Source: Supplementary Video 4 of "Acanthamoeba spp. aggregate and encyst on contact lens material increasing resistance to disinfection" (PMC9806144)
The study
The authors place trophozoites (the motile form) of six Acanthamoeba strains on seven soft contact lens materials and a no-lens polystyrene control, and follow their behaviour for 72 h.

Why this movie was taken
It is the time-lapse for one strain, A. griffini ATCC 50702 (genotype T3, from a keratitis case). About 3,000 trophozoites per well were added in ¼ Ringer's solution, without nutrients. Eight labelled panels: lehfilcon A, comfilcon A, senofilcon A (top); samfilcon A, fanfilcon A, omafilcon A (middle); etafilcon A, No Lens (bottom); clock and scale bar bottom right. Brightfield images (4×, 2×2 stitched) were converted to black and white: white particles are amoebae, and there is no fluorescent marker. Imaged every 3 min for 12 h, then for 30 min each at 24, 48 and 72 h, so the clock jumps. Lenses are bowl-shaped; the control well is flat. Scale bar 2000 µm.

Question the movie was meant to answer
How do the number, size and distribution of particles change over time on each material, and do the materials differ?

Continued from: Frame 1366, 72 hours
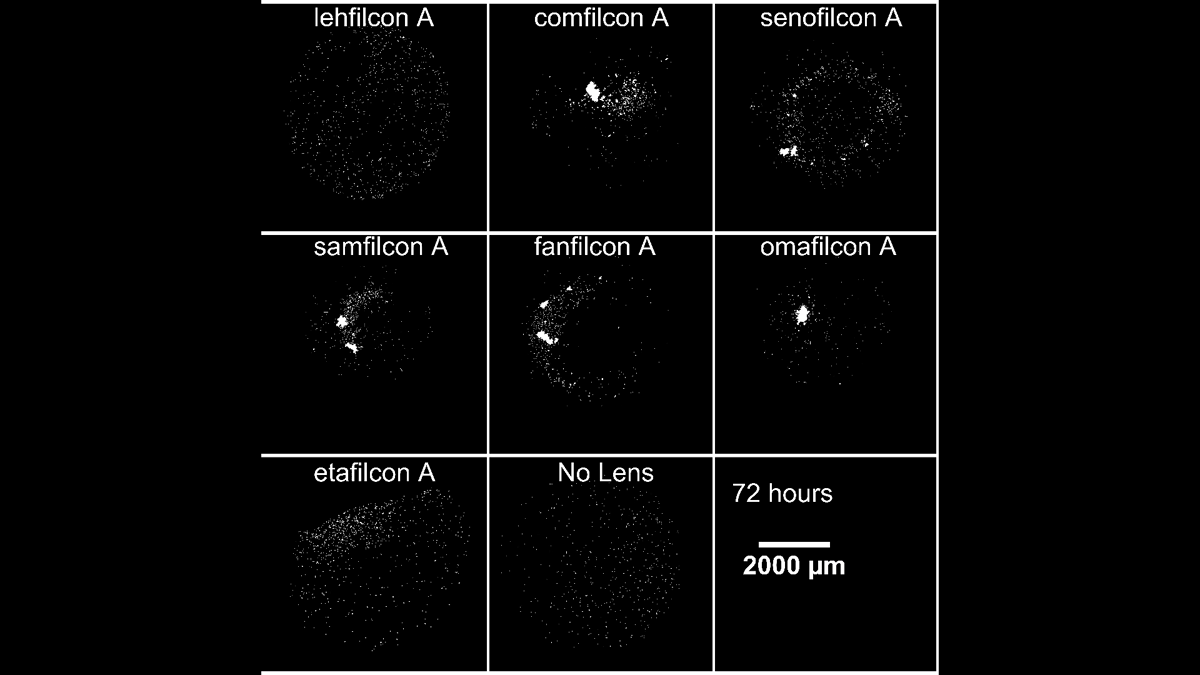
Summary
Starved *A. griffini* trophozoites settled as single cells, then followed one of two courses. During the first hour, more cells became detectable on every lens, too fast for division; settling, spreading and focus probably contributed. From about 01:03 to 01:57, crowded cells on comfilcon A, fanfilcon A, senofilcon A, samfilcon A and, slightly later, omafilcon A gathered into clumps. Crawling or sliding probably brought cells together, and cell-cell adhesion, apparently stronger than grip on the lens, held them.

Until about 07:15, clumps fused, absorbed nearby singles and compacted. They then kept reshaping with little visible growth, as expected if motile trophozoites held them together. Fusion continued, and omafilcon A formed a new cluster by 11:33. Between 12 and 24 hours the clumps' outlines shrank by roughly 15–40%, but large aggregates persisted at 24, 48 and 72 hours. Lehfilcon A and No Lens stayed dispersed throughout, while etafilcon A formed only small, transient clusters within a loose band. Encystment could not be recognised, though this strain belongs to a group with 20–50% encystment in similar medium (PMC12626805).

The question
Partly answered. Detectable particles rise early on lenses, then fall where cells merge, so number drops as size grows; No Lens rises later, mostly between about 02:00 and 05:30, and loses about a quarter of its particles between 24 and 48 hours. Dispersed specks at 00:00 become clumps by 01:57 on five materials. Comfilcon A and omafilcon A each build one dominant mass, while senofilcon A, samfilcon A and fanfilcon A carry several along a rim. These differences are clear at 07:15 and persist at 24 and 72 hours, with lehfilcon A and No Lens dispersed and etafilcon A intermediate. In the paper's movies of three other strains, lehfilcon A and No Lens again carry no lasting large clump, but the pattern on other lenses varies: *A. castellanii* ATCC 30010 forms a row on comfilcon A, and *A. lenticulata* builds a large mass on etafilcon A. One mass or many is therefore not fixed by material. The cause is unresolved: one well per material is shown, and chemistry, lens shape, tilt and crowding vary together. Particle counts do not measure attached cells.

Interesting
1. Clumps fuse selectively, and distance alone does not decide it. Two fanfilcon A clumps about 450 µm apart at 04:15 joined by 05:27, yet samfilcon A's close pair separated between 48 and 72 hours and senofilcon A's pair stayed under 100 µm apart for the last half hour. Grip on the lens may limit fusion, or lenses may shift. Fairly sure of the pattern, unsure of the cause. Test: track labelled cells on lenses carrying fixed beads, with and without actin inhibition.

2. Aggregation can restart late. Omafilcon A's second cluster formed by 11:33 in a sparse region, so cells remain adhesive, perhaps attracted by a signal. Fairly sure it formed; attraction is a guess. Test: place fresh amoebae near aggregates or their conditioned medium, and block candidate adhesins.

3. Lehfilcon A keeps cells dispersed despite more detected cells than No Lens early on. In another of the paper's movies, a spheroid grown on comfilcon A and moved to lehfilcon A loses most of its cells as crawling individuals, leaving a small compact remnant. Its surface may therefore favour grip over cell-cell contact, which lens shape alone would not explain; that movie shows no spheroid moved to another lens for comparison. Sure of the dispersal, moderately sure the surface contributes. Test: seed flat pieces of each material at matched densities, measure detachment force, and stain for cysts.

